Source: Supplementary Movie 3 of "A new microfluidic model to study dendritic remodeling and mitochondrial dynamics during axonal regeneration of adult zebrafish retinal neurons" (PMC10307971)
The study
The authors set up a primary culture of dissociated adult zebrafish retinal cells, first in well plates and then in microfluidic devices, to film living retinal ganglion cells (RGCs). The optic nerve is crushed two days before culturing as a conditioning lesion.

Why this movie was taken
It is part of the basic description of the culture. Cells come from Tg(Tru.gap43:GFP)mil1 fish, in which the gap43 promoter drives GFP in outgrowing neurons, here RGCs. GFP is shown in greyscale (bright on dark), in one panel; other retinal cells, seeded at high density, carry no label. Confocal time-lapse; the legend states 10 min intervals over 5 h, played at 5 frames per second. No clock or scale bar is visible in the frames seen. The legend says day in vitro (DIV) 1, but the on-screen label says DIV 2; the vessel is not stated.

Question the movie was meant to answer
What do the GFP-labelled cell bodies and their neurites do over several hours in culture, in position, shape and relation to one another?

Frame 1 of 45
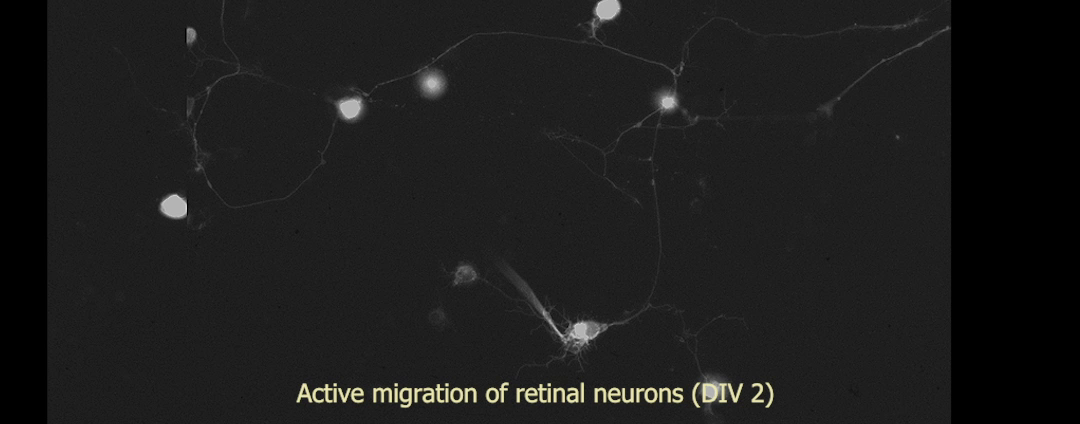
These are adult zebrafish retinal ganglion cells (RGCs) rebuilding an arbor after dissociation stripped them of axon and dendrites. Unlike those of mammals, zebrafish RGCs regrow a cut optic axon, and the optic nerve crush two days before plating should already have started that growth programme. The gap43 promoter belongs to it, so GFP marks cells in an outgrowth state and fills them, showing their whole shape. In growing neurites generally, microtubules support the shaft while actin drives the growth cone, which pulls on whatever it adheres to; the same machinery can drag a soma that is weakly anchored. The movie asks whether these cell bodies stay put while neurites grow, or move too.

Outgrowth is already well under way. Several rounded somata carry thin, branched neurites many cell diameters long, some ending in finely branched tips that are probably growth cones. Some neurites run close to other labelled cells, though contact or synapses cannot be judged here. The cells differ: one soma bristles with short processes beside a broad, fan-like extension, whereas another is round with no clear neurite of its own, perhaps lying above the focal plane. The dense unlabelled retinal cells are invisible, yet they may guide or obstruct what follows. A single frame cannot show migration.

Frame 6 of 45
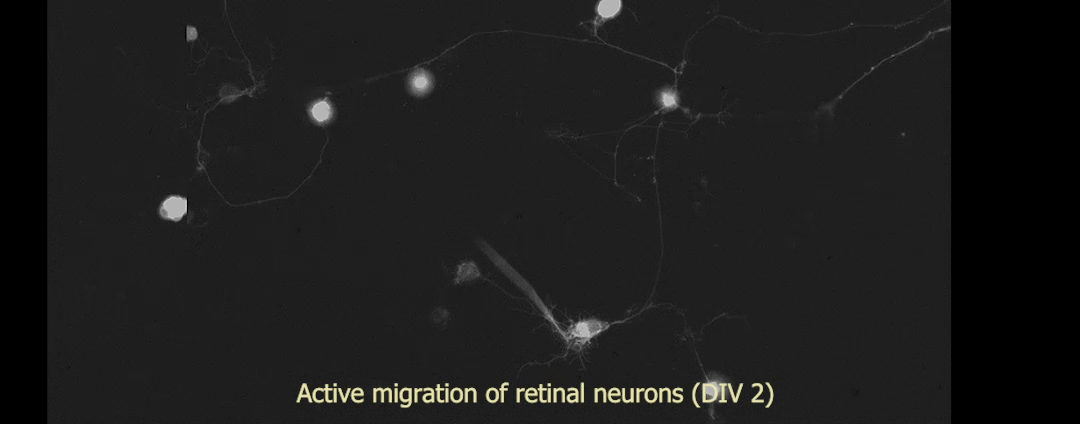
One RGC soma and a dim, roughly soma-sized hub of processes are drawing together. The soma has shifted by a little more than its own diameter toward the hub, while most other somata hardly moved, so this is not stage drift. The hub, largely hidden by a seam between image tiles in frame 1, has probably moved the other way and now lies about four diameters off. The long looping neurite that joins them keeps its distal course, and only the part nearest the soma has re-angled, so the shaft seems anchored. The neurite reaching the soma's far side now fades out short of it, through loosening or defocus, and the round RGC beside that neurite has shifted by half a diameter the same way.

The pull could come from a faint process that spanned the gap in frame 1, though it is no longer visible; in other neurons, tension in a leading process hauls the soma (PMC7490296). Jostling by unlabelled cells is also possible. The hub could be a second, dimly labelled cell or a large growth-cone-like expansion. The fan-bearing cell has extended its broad process while its soma stays nearly fixed, so outgrowth and soma movement can occur separately.

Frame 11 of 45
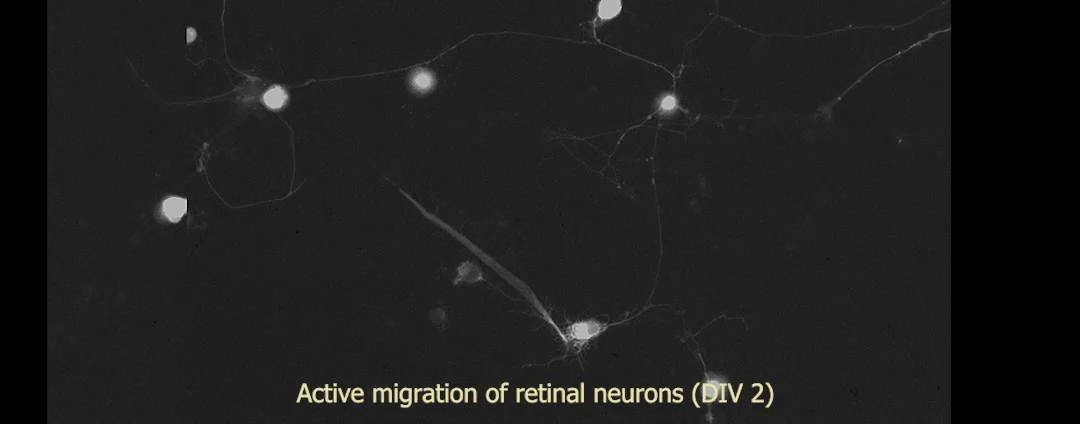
The migrating RGC soma has advanced again, by about two of its own diameters, and now sits against the hub, which has moved far less in this step. So the soma came to the hub. The looping neurite keeps its distal course while its soma-side segment swings after the cell body. A short spur remains at the new bend, roughly along the old path, perhaps a trailing remnant or a new branch at an adhesion site. Repeated travel in one direction favours active, probably actomyosin-driven, translocation over random jostling, though the hub could be pulling if it is another cell. The hub's compact spray has given way to longer, smoother processes.

The long neurite behind the soma is again sharp almost up to it, so its earlier fading was more likely focus than detachment.

The fan-bearing RGC has lengthened its broad process by several soma diameters into a tapered shaft with a fine tip, while its soma barely moves, although refocusing may exaggerate the gain. The time between distinct images is uncertain, so distances are safer than speeds here.

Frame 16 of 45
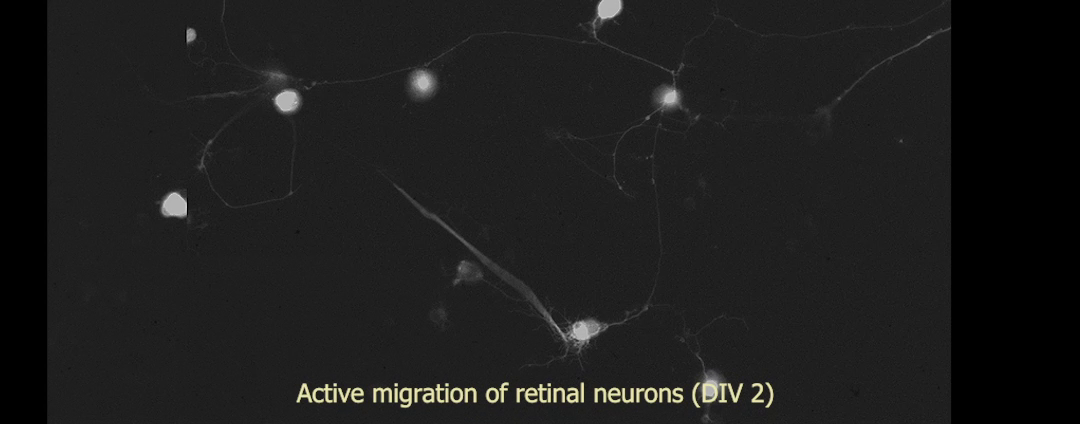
The migrating RGC soma has reversed, moving back about half its diameter toward the long neurite behind it. The hub moved the same way, by more than the soma did, while the nearest round RGC hardly moved. This coupling suggests that soma and hub, now side by side, are pulled together by adhesion or shared tension. The hub may be part of this cell's own arbor or a second cell stuck to it; the single label cannot tell them apart.

The process trailing from the hub is now straighter and thicker, as if under tension. The long neurite ahead is kinked where it nears the hub, which fits slack or local remodelling. The loop keeps its anchored bend while its soma-side segment follows. Its spur has shortened, favouring a retracting remnant over a new branch.

The reversal weakens the case for steady, directed migration; a shifting balance of pulls is likelier. Elsewhere, the fan-bearing cell's process lengthens slightly and narrows, and an RGC on the far side sweeps one branch into a curve.

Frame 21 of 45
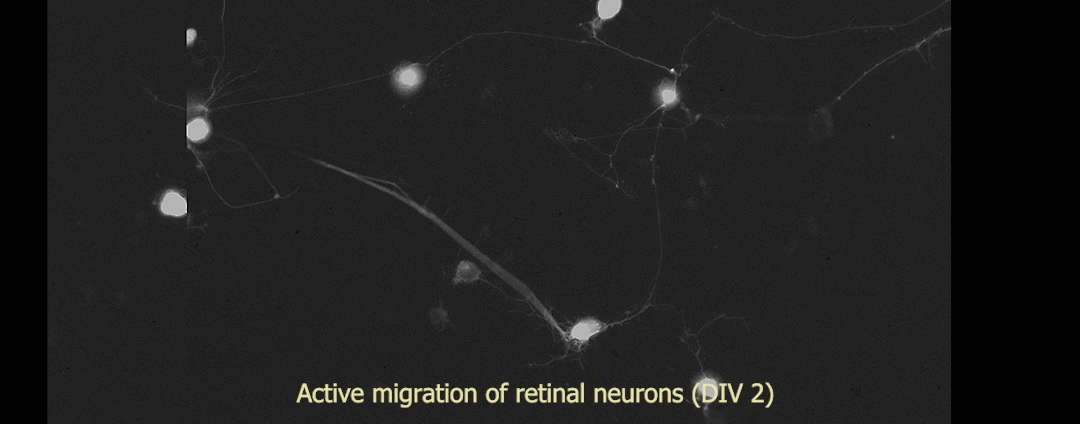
The migrating RGC soma has resumed its original direction, travelling about four of its diameters away from the round RGC, so the frame 16 reversal did not last. The hub moved with it again, so the two are firmly joined, whether as parts of one cell or as two adhering cells. The soma moved toward the side where the hub's thick process ran, and the loop's limb on that side shortened sharply, bringing the soma close to that anchor point. Both fit contractile neurites hauling the cell body, though actomyosin is not imaged. The opposite limb instead lengthened slightly, so it was paid out rather than pulling.

The long neurite between hub and round RGC has lost its kink and runs straight, as a tethered strand under tension would; the round soma has shifted about two-thirds of a diameter the same way. The loop's bend has slipped a little toward the soma while its spur's tip stayed put, making the spur a likely anchored side branch rather than a retracting remnant.

The fan-bearing RGC lengthened its process by roughly three soma diameters, curving it toward the vacated area and splitting part of the shaft into two strands, while its soma stayed put.

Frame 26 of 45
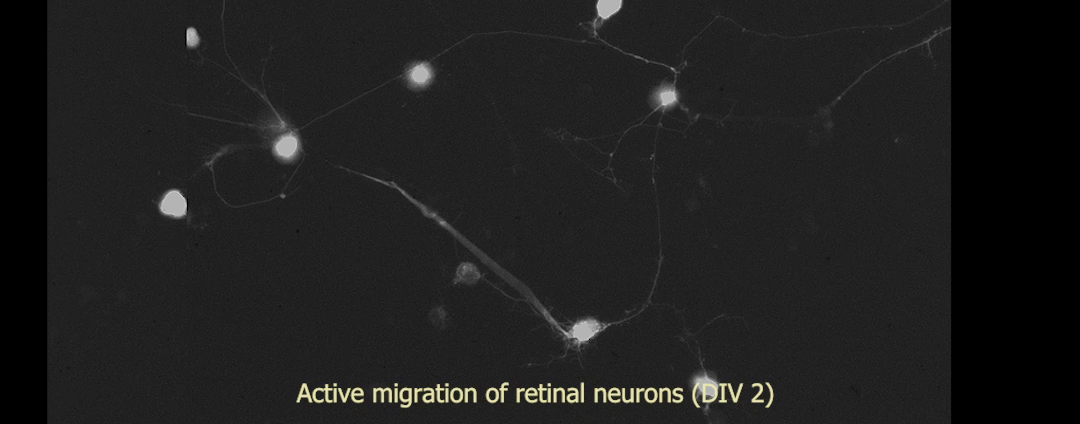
The migrating RGC soma has reversed again, this time by about four of its diameters, so it travels back and forth among its anchored neurites. The return is not along the same line: the soma now lies about two diameters nearer the fan-bearing cell than it did at frame 16. The hub came back with it, again showing that the two are firmly joined. Processes left behind now run out straight from the hub, as if paid out under drag. The loop keeps its anchored bend, and its near limb swings to follow the soma and shortens to about half.

The strand to the round RGC has shortened yet stays straight, so it took up its slack, which fits a contractile or elastic link. The round soma has shifted about half a diameter away, undoing most of its earlier displacement; release of the migrating cell's pull could explain this. Actomyosin remains inferred.

The fan-bearing RGC's process has narrowed, its two strands have closed together and its visible tip has drawn back by about a diameter. It lies about a soma diameter from the returning cell, without visible contact.

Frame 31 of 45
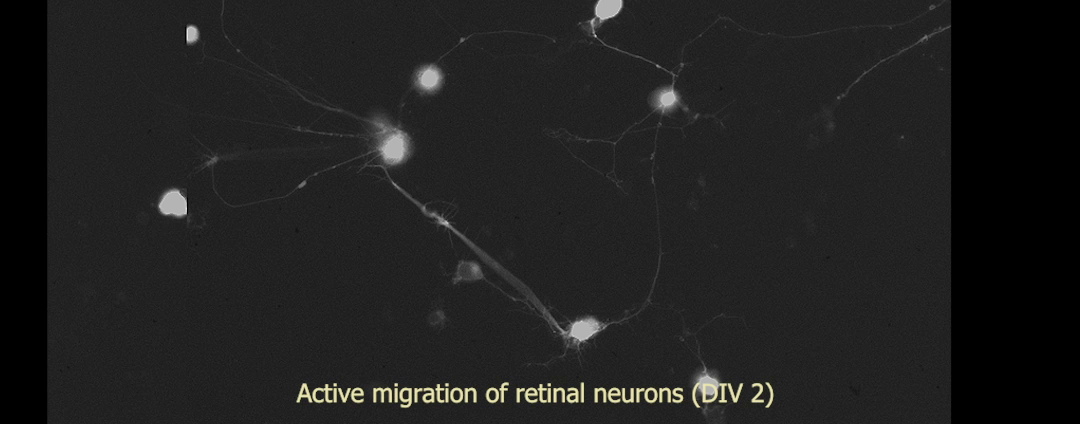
The migrating RGC soma has kept going, covering nearly five of its diameters toward the round RGC and bringing its hub along. Its processes now trail behind in a long, nearly straight fan, and the loop's near limb has about doubled in length while its far bend holds. Anchored neurites are therefore being paid out or stretched behind the cell body. The swelling on that limb, probably the former spur-bearing bend, has moved about a diameter toward the soma, so that anchor has probably given way.

The strand to the round RGC is now short and curved. It looks slack rather than pulling, although it could have pulled earlier. Beyond the round RGC, the long neurite that ran unbroken to a far junction at frame 26 now stops about two diameters short of it and has a swelling at its bend; only a faint thread spans the gap. This fits breakage or retraction as the round soma shifts by nearly half a diameter.

The soma now lies at the fan-bearing cell's process, whose far tip has been replaced by short twigs beside the soma; a tuft of filopodium-like protrusions has appeared farther down the shaft. Contact is plausible and might contribute traction, but adhesion cannot be confirmed. The fan-bearing soma remains fixed.

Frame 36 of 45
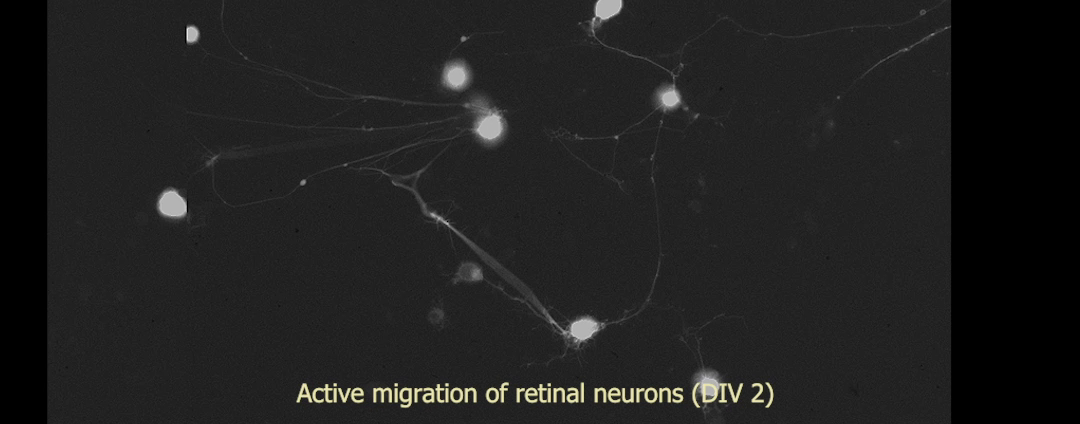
The migrating RGC soma has pushed on by more than four diameters and passed the round RGC, with its hub still beside it. The round RGC therefore cannot be towing it forward now. No leading neurite is visible, only short spikes around the soma's front. The pull could come from local protrusions, an unseen process or unlabelled cells.

The trailing neurites lengthen again, yet the swelling on the loop's limb has stayed put while its distance from the soma doubled. The added length therefore lies between swelling and soma, by stretching or addition of new shaft, rather than by sliding of the whole limb.

The round RGC has moved just over one diameter the same way, perhaps dragged along. The long neurite beyond it has withdrawn its free end by about two more diameters, leaving a short filament past a bright swelling. Its progressive shortening favours retraction after a break over a mere loss of focus.

The fan-bearing RGC's process now ends in a fork, with one fine strand drawn out toward the departing soma. This strengthens the case for adhesion, but as a drag rather than a pull. Its own soma stays fixed.

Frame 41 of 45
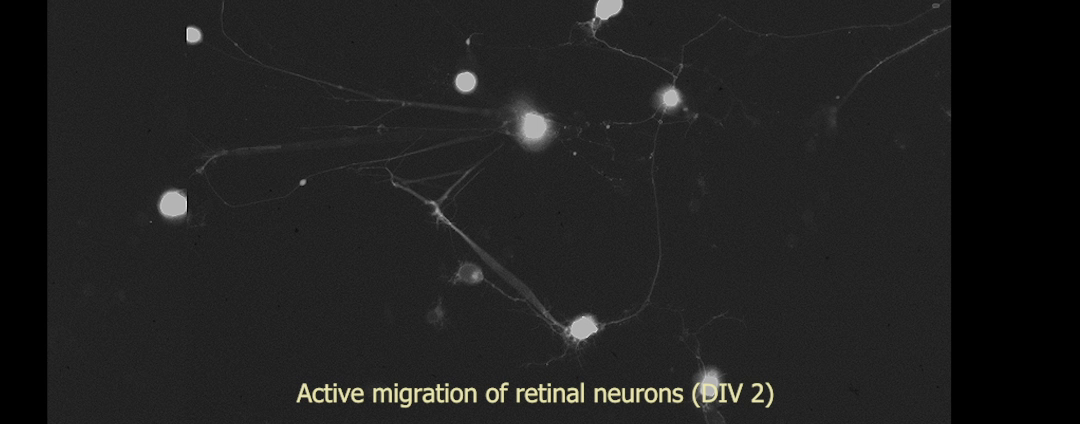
The migrating RGC soma is still advancing, but only by about two of its diameters, a shorter step than the previous two. It has reached the branched tip of another RGC's neurite. No visible link joined them at frame 36, so that branch is unlikely to have hauled the soma earlier, though it could now offer a foothold or an obstacle. The branch, continuous before, is now a broken row of beads with only its base still an even shaft, which could be retraction or local damage, with some defocus. The migrating soma and hub are also blurred, so this cell may be riding above the focal plane.

The fan-bearing RGC's fork has opened into a wide triangle. Its arm toward the soma is longer and straight, with a strand stretched between the arms, which fits continued adhesion under tension, though the arm fades before reaching the soma. The trailing neurites lengthen while the loop's swelling again stays put, so extension still occurs near the soma. The round RGC follows by about half a diameter and now has a sharp, smaller outline, from refocusing or rounding up; its long neurite has shortened further to a stub with a swollen tip.

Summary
Regrowing zebrafish RGCs, lit by the gap43 promoter's GFP, extend neurites that stick at fixed points; a weakly held soma can travel while its arbor deforms around it. The film holds only nine distinct images: 80 min at the stated 10 min step, or about 37 min apart if they span 5 h, so speeds are uncertain. One RGC soma joined a dim hub by frame 11 and lay about seven diameters from its start by frame 21, with a brief reversal near frame 16. It then turned and covered about 15 diameters, over a third of the field's width, by frame 41. The hub, which began several diameters away, travelled with it thereafter; it may be a second cell or part of the same arbor. The loop kept its far bend throughout, and its near limb lengthened mainly near the soma after frame 31. The fan-bearing RGC grew a long process until frame 21, lost reach by frame 26, and formed a fork between frames 31 and 41, while its soma stayed fixed. Probable drivers are actomyosin contraction and shifting adhesion, but neither was imaged, and unlabelled cells may contribute.

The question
The movie answers this partly. It clearly shows that cell bodies can move independently of one another: one RGC travelled both ways (frames 1, 21, 31 and 41), the round RGC shifted by smaller steps, and most others held position. Neurites are not passive remnants: they extend, narrow, fork and straighten (frames 11, 21 and 41), and they re-angle as the soma moves while distal points stay anchored (frames 1, 11, 21 and 31). Soma and hub converge by frame 11, and the soma reaches other cells' neurites at frames 31 and 41, but contact, adhesion and force are not resolved. The soma also moves away from the round RGC and later passes it, so the legend's movement "towards one another" describes only part of its path. One traveller in one field cannot show how common migration is, and the title's "active" is plausible rather than demonstrated.

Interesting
The round RGC shifts the same way as the migrating soma in six of the eight steps and barely moves in the other two. This suggests mechanical coupling; moderate confidence, because the linking strand looks slack at frame 31 and is not visible afterwards, when the round RGC makes its largest move. Laser-cutting the strand and tracking recoil would test it.

The long neurite beyond the round RGC is continuous at frame 26, ends free short of its junction at 31, and shortens at 36 and 41 to a stub with a swollen tip near its old bend. Stepwise shortening suggests breakage and retraction while the soma is displaced; fairly confident of loss, though a faint thread persists and defocus could contribute. In other work, rapidly towed neurites sometimes thin and break (PMC4532915). Z-stacks with a membrane dye and tubulin label would distinguish these.

The other RGC's branched tip is continuous at frame 36 but broken into beads at 41, as the migrating cell arrives. Contact-induced retraction or damage is possible; low confidence, since one event could be coincidence or phototoxicity. Comparing many contacted and uncontacted branches, with calcium imaging and lower light, would test this.

